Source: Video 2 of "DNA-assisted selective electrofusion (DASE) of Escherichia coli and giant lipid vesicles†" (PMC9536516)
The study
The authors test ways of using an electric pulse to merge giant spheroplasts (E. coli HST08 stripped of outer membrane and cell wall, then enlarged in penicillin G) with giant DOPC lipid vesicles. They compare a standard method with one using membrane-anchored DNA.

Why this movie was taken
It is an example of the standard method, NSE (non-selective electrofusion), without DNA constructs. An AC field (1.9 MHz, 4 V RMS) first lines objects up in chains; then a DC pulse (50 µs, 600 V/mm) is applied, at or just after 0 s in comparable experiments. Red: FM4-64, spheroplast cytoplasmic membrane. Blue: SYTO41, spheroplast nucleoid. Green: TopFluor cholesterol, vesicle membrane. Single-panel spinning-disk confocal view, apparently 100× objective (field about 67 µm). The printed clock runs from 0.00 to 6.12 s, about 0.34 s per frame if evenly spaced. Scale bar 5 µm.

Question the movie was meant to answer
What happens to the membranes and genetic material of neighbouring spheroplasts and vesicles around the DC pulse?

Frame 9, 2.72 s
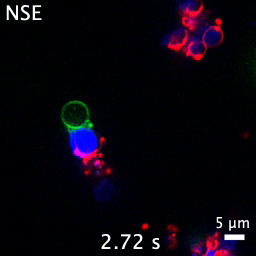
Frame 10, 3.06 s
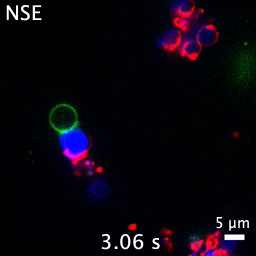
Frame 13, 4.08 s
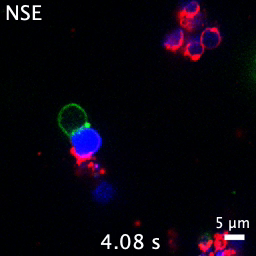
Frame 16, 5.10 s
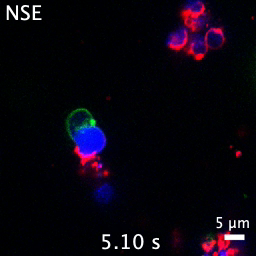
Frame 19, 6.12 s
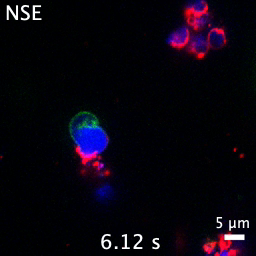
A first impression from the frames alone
The last vesicle may be wrapping the bacterial body as a cup rather than fusing with it. Seen: from 4.08 s one vesicle wall straightens into a tangent running onto the body's flank. The body bulges into the vesicle base, speckled TopFluor lies over its cap, and a faint TopFluor rim reaches the other flank. FM4-64 is not seen on the dome, and a sharp SYTO41 step persists. Known: a vesicle that has lost volume has spare membrane that can wrap an adhering sphere, and full fusion should let both membrane dyes mix. Inference: partial engulfment could give the two-lobed shape and, by overlap in depth, some of the faint lumen SYTO41. The rival is an already open two-lobed compartment whose step is the edge of a cohesive nucleoid, but missing FM4-64 on the dome argues against that. Hemifusion is also possible.

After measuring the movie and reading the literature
Last vesicle opens sideways rather than wrapping
In this one event, the cup-like shape at the end of the movie is best read as a slow, one-sided opening between a vesicle and an already merged bacterial body, with bacterial dye entering the vesicle, rather than as a vesicle wrapping around an intact body.

No z-stack, FRAP or soluble marker exists for this movie, so whether the compartments are joined is inferred, from one event in one plane.

The first reader proposed that the last vesicle wraps the bacterial body as a cup. Most described features are there in frames 13-19: a wall tangent to the left flank, a speckled TopFluor seam, a SYTO41 step and no clear FM4-64 on the dome. The faint flank rim is weak, since the compressed file shows a green trace around the spheroplast before fusion; only late frames exceed it.

Two changes favour fusion. The left end of the seam falls from 166 to 31 grey levels between frames 12 and 19, while the middle and right remain. SYTO41 in the dome rises from 8 to 67, while regions just outside the dome wall stay at 4-9 and regions beside the body reach about 20. In frames 9-12, the same pair merely touching, neither change is present. The outline also shortens and its waist widens.

Some results are less clear. Most of the partition survives to the last frame, filling is only slightly left-first, and the dome signal declines toward the apex, so overlap from a tilted body may contribute. The outline volume exceeds the sum of parts by 11-23%. No full rounding occurs.

The missing FM4-64, the main argument for wrapping, does not hold. In the one clear fusion measured, s012 (the Fig. 6 event), a similar tangent wall and curled seam resolve into one sphere, yet FM4-64 is still on the bacterial side at 6.12 s. The authors say labels are not yet uniform. Here two earlier vesicles had also vanished into the body, whose size fits spheroplast plus both; the facing cap may thus already be mostly vesicle lipid, an inference.

I favour slow one-sided fusion with a retained partition at about 85%, wrapping at about 7%, and overlap or hemifusion for the rest. The geometry was seen in 1 of 5 other movies opened, and wrapping was identified in none, though only s012 was measured.

The movie is Video 1: its event is Fig. 1C and 1E, labelled non-selective fusion. Fig. S8 shows content mixing under the same method. Vesicle wrapping of particles is known (abstracts only). The source thus already shows and names this event; only the seam and lumen measurements are added.

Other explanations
Cup-like partial wrapping of an intact body, about 7%. For: tangent wall, two lobes, late flank rim, seam still present in the middle and right. Against: left seam lost and dome blue rises. Its main argument fails: 1 of 1 measured clear fusion (s012) also shows no FM4-64 gain at the far pole (92-95 before, 49-82 after), and the paper says labels are not yet uniform.

Depth overlap (body tilting under the dome) as the main cause of dome SYTO41, about 5%. For: lobes approach, signal falls toward the apex. Against: sharp edge at the dome wall. The side control cannot exclude a tilt, so a part contribution stays open.

Hemifusion, or hemifusion with a small leak, about 3%. For: retained partition. Against: dye enters and the left seam is lost.

Compression/chroma leakage: explains faint red and blue outlines and the early green ring, not the filling or seam loss.

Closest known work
PMC9536516 (opened): nearest; shows this event as fusion (Fig. 1E) and plots a like event (Fig. 6). Left as new: only the seam-loss and lumen-filling measurements of this one event.
PMC4167692 (opened, passages): HeLa-GUV electrofusion, contents passing through pores in the contact zone; no seam time course in the passages read.
PMC4081812 (search abstract only): electrofused vesicles deform to budded shapes.
PMC9101053, PMC12636076, PMC11025115 (search abstracts only): wrapping or engulfment of particles or small vesicles by giant vesicles, the kind of process proposed.

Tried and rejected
FM4-64 absence as evidence against fusion: rejected by s012. Early flank rim as wrapping: at leakage level. Dome SYTO41 as side halo only: rejected; tilt overlap not testable. Left-first filling as proof of a left pore: only slight and not lasting. Volume: cannot separate wrapping from fusion, and exceeds the sum of parts by 11-23%. Further searches gave nothing closer.

